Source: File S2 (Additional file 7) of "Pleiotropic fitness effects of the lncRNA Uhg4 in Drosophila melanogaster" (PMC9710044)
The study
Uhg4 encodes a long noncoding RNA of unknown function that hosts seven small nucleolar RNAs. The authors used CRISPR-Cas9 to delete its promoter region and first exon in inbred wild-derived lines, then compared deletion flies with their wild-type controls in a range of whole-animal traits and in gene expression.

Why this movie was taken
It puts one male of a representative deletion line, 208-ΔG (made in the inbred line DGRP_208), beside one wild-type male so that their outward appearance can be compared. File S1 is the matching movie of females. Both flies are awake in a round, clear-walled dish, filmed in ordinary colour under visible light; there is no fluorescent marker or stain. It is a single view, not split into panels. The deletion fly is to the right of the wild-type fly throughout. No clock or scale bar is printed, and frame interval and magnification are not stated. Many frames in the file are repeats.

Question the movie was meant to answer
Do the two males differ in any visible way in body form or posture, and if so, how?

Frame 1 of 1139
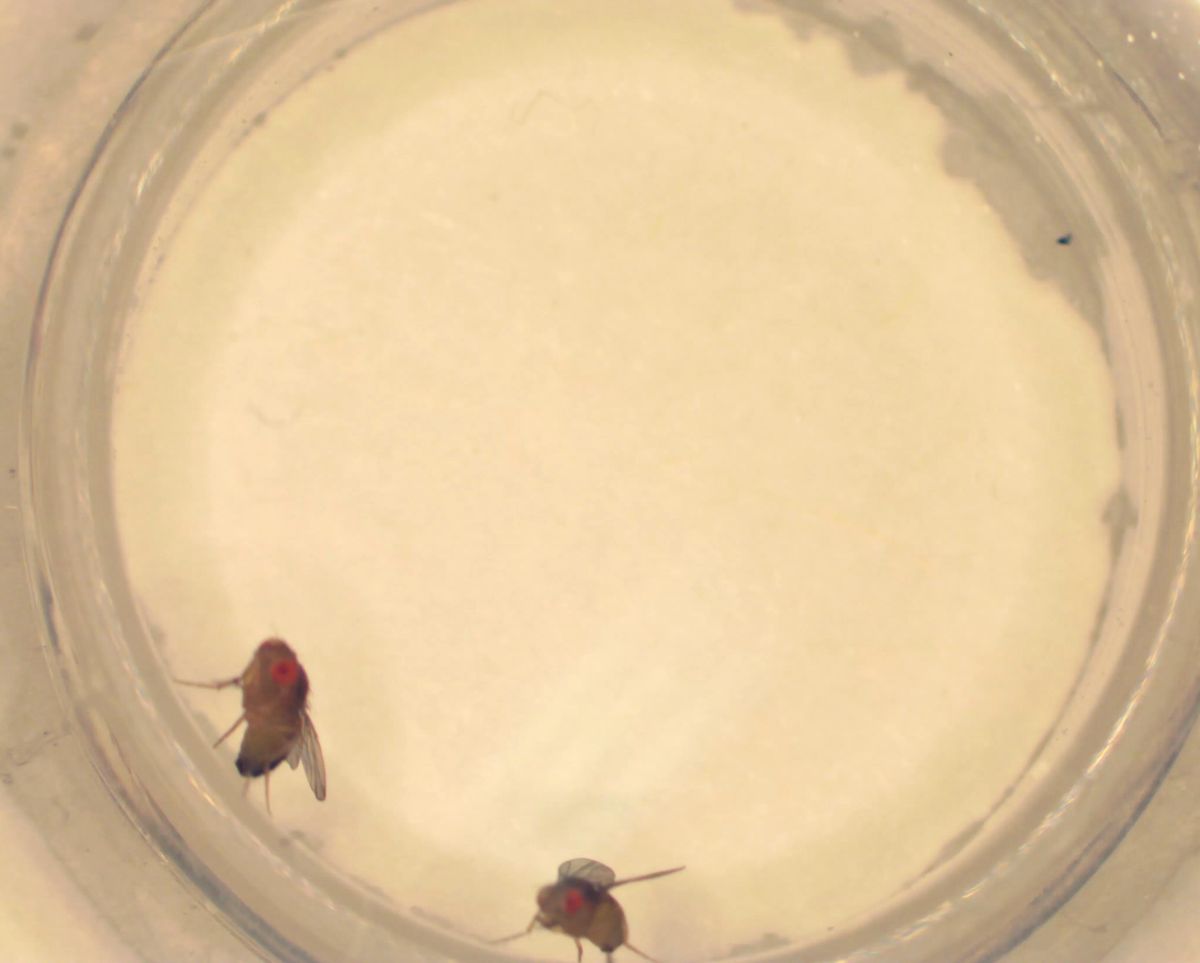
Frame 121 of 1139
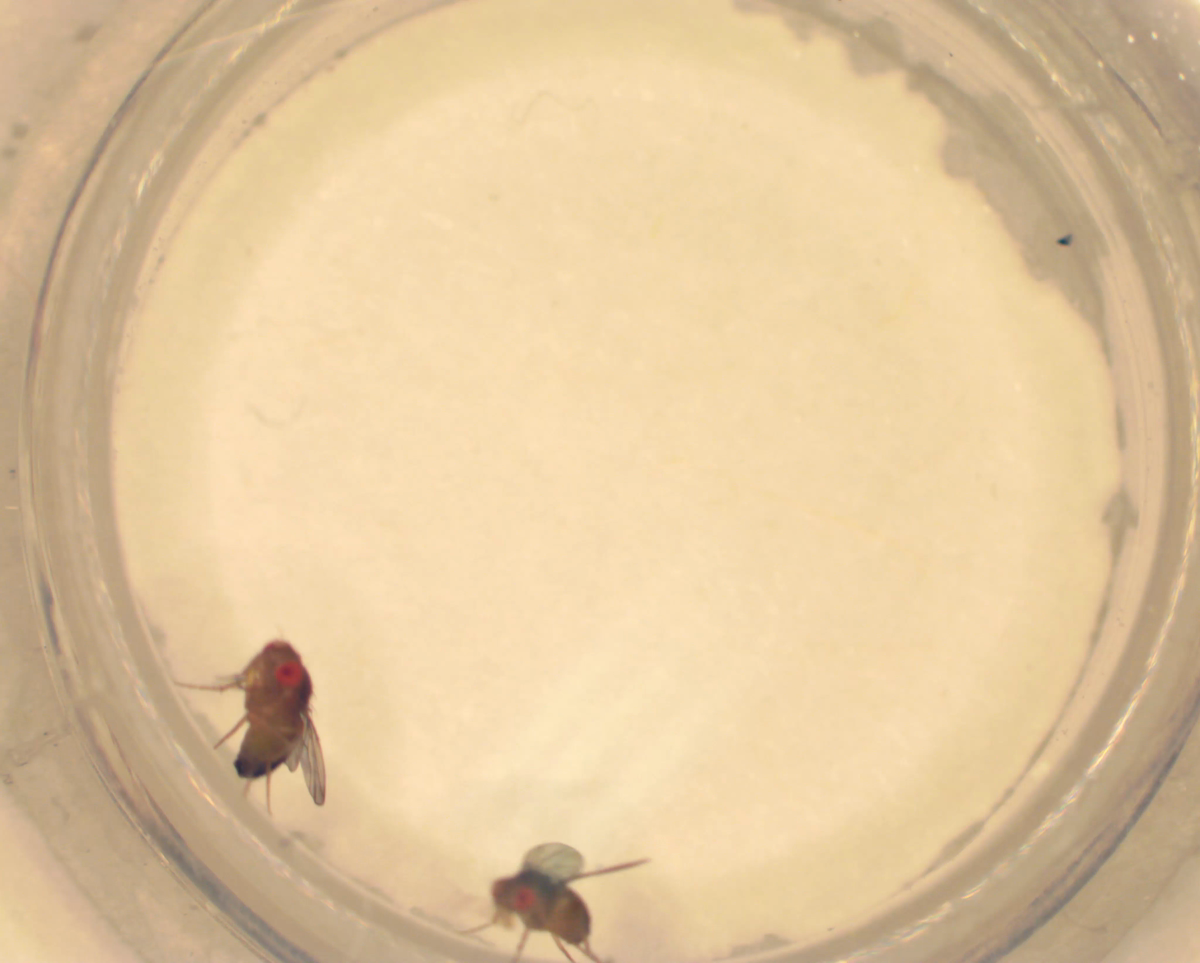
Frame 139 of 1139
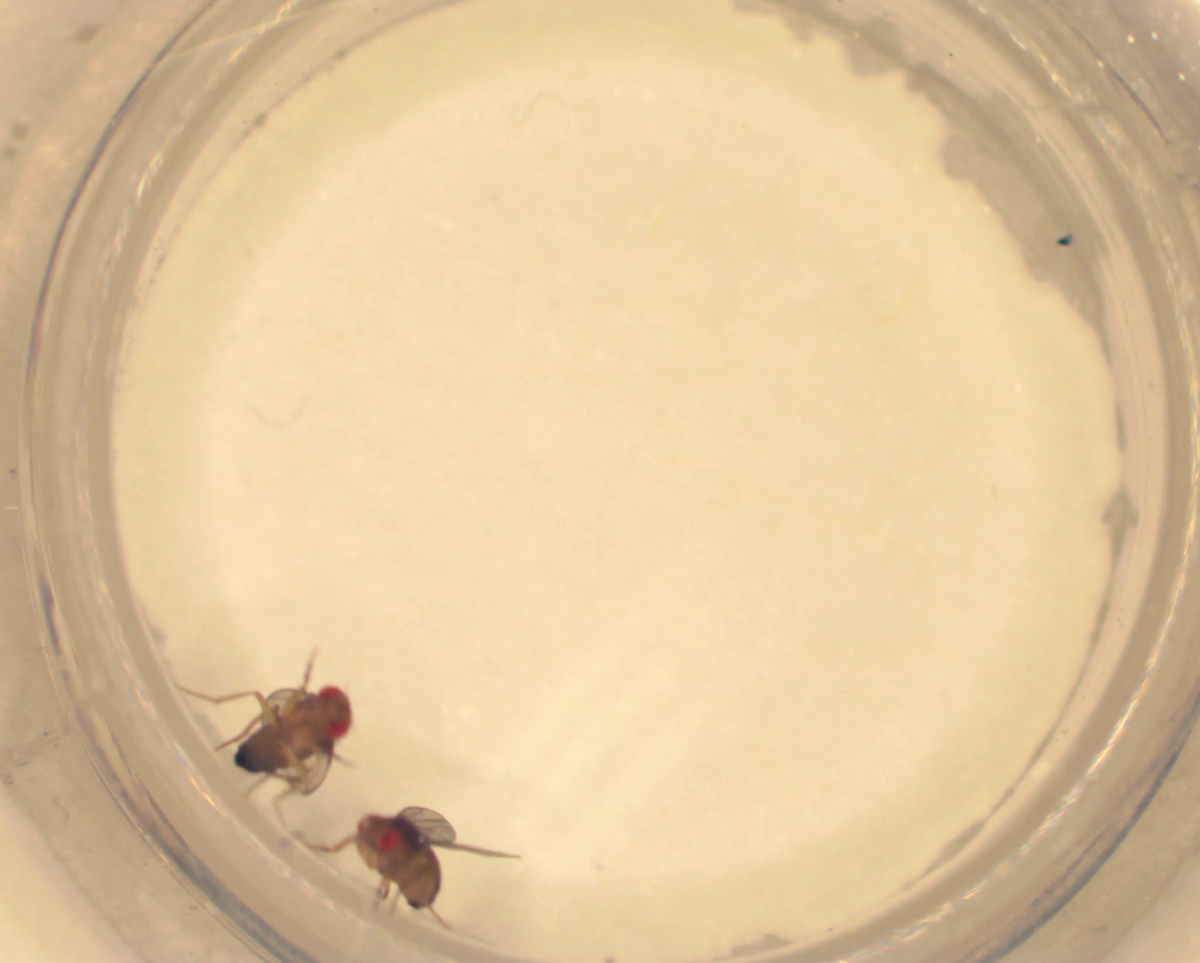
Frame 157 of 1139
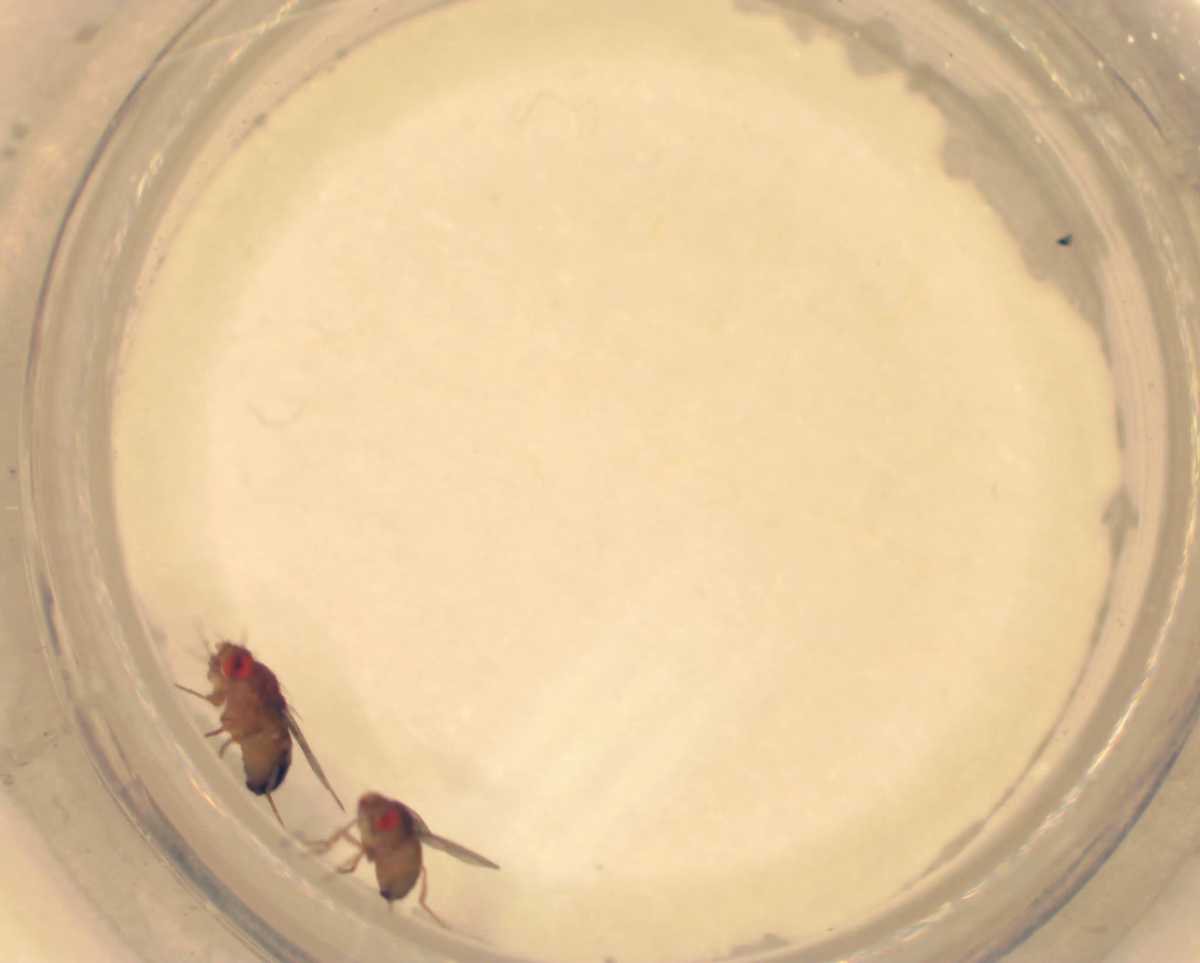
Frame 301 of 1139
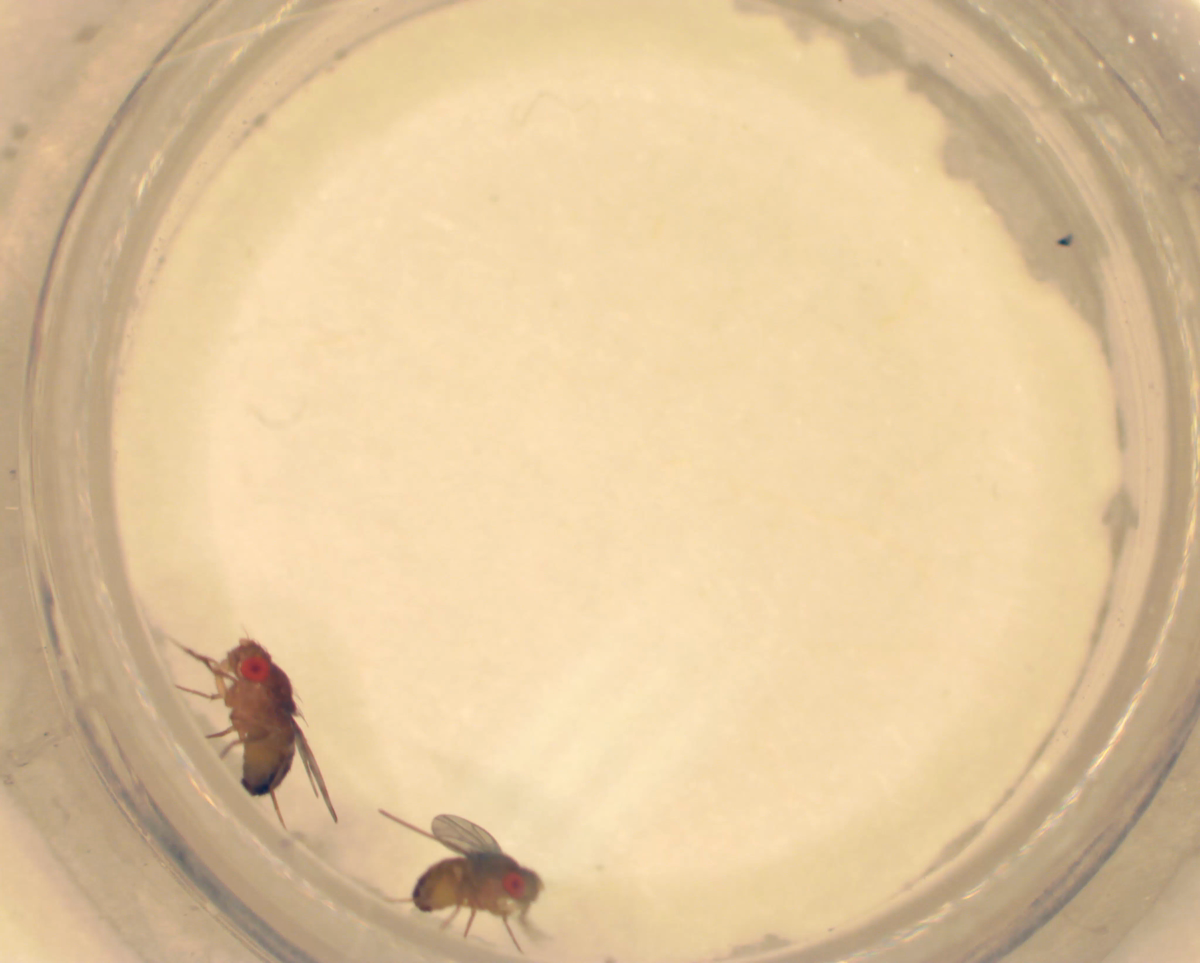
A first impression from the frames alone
The deletion male never rests his wings over his abdomen, whether walking, standing, turning or probably grooming. In the sampled frames the 208-ΔG male carries both wings up and out from the thorax, leaving his abdomen uncovered, most clearly at 1, 301-445, 1018 and 1129-1135. The wild-type male's wings trail narrowly behind him apart from one twist near 139. The deletion male keeps the posture when facing away from or far from the other male, which argues against a wing threat. The wings are expanded and clear and the legs work, so the fault is probably local to the wing hinge, flight muscles or their control. The background does not explain how loss of a snoRNA-hosting lncRNA would reach that tissue.

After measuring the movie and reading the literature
Mutant male holds wings raised and spread
One filmed fruit fly male lacking the start of the noncoding RNA gene Uhg4 keeps both wings raised and spread instead of folded on his back; this is real, but it is what the authors filmed the movie to show and say in their text.

A resting fruit fly folds its wings flat along the back. The male carrying the 208-ΔG deletion of Uhg4 does not. I scored the 99 decoded frames that differ visibly from the one before: his wings are lifted off the abdomen in 99 of 99. These are repeated views of one animal. In oblique views one wing is edge-on while the other is face-on, which shows sideways spread as well as elevation. In the side views at 473-911 only elevation is clear.

Angles are less clean than the pictures. The projected wing-to-body angle has a median of 36 degrees in the deletion male (12 poses, 26-81) and 18 in the wild-type male (11 poses, 14-31), and 3 of the 12 deletion poses fall inside the wild-type range. The highest values are foreshortened. Landmarks were placed by hand and not blind.

The first reader overstated how still the wild-type wings are. He spreads or flaps them near 139-151 during contact and lifts them at about 1079-1095 while turning, then returns to a narrower posture. The deletion male does not.

A display is unlikely: the posture precedes contact, persists across the dish, and appears in the companion movie, where a 208-ΔG female holds her wings in a V beside a wild-type female with wings together. In all, 2 of 2 filmed deletion flies show it and 0 of 2 wild-type flies. Both deletion flies are of one line, so damage or handling is made unlikely but not excluded by the movies alone.

The paper reports exactly this. Its Results say homozygous DGRP_208 deletion flies carry their wings elevated and partly spread, citing this file. The legend says the same and the Discussion links wing position to a wing-morphogenesis gene network. No figure or supplement I opened plots angle or penetrance.

A local fault of hinge, muscle or control is reasonable but untested. Held-out wings are a known class of trait: tilt gives the same raised and spread form, and loss of lms gives held-out wings with normal-looking muscles. Cause is also untested: without rescue, the lncRNA, its two reduced snoRNAs, shared regulatory DNA and a linked change cannot be separated. A link through stripe, a tendon factor on the authors' list, was not borne out in the filmed line.

Conclusion: a true observation, the intended content of the movie, and already in the source paper. Only penetrance and mechanism remain open, and this movie can address neither.

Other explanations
1. Wing threat or courtship display (0.02). For: the males are close or touching at about 131-165. Against: posture present at frame 1, kept at opposite sides of the dish in 99 of 99 frames, and shown by a female.

2. Handling, anaesthesia or injury (0.05). For: one fly per movie; handling for the videos was not found in the passages I read. Against: both wings whole, and it repeats in a second fly of the other sex; but n is 2, so this rests partly on the paper's statement.

3. View angle alone (0.02). For: 3 of 12 deletion poses fall within the wild-type range. Against: one wing edge-on while the other is face-on, and the dorsal V in File S1.

4. Linked second-chromosome variant or off-target change (about 0.15). For: stocks kept over a CyO balancer, no rescue. Against: several independent deletions, backcrossing, guides without predicted off-targets.

5. Loss of the two snoRNAs, or of regulatory DNA, instead of the spliced lncRNA: sub-hypotheses of a locus effect that the data cannot separate.

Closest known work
PMC9710044 (opened; source paper): the identical finding, same flies. Nothing in the observation is left as new.

PMC10183093 (opened in passages): tilt mutants hold wings about 45 deg out and also raised, 'up and out', in about 50% of flies, whereas other held-out mutants keep wings horizontal. Same kind of posture; differs as an unmapped classical mutation with a broken L3 vein and missing sensilla.

PMC3002276 (opened in passages): lms null flies hold wings out at typically about 45 deg, penetrance about 40-80%, with direct flight muscles present and normal in form. Similar posture, different gene.

PMC3315481 (opened in passages): HOW, an RNA-binding protein of muscle and tendon that acts on stripe RNA. Relevant only to a possible mechanism.

PMC9539844 (abstract only): loss of resilin gives held-down wings.

No other paper on wing posture in Uhg4 or another fly snoRNA host gene came up in checks.

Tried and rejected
Automated body-core segmentation often lost the wild-type male near the wall and changed shape with view, so it was not used for angles.

An angle threshold that separates the genotypes in side view fails: 3 of 12 deletion-male poses lie below the wild-type male's maximum, and the females overlap too.

Stripe down-regulation as the link was set aside because the filmed line does not show it in Fig. S4.

Male wing threat was rejected because the female shows the posture and the male keeps it in 99 of 99 frames.

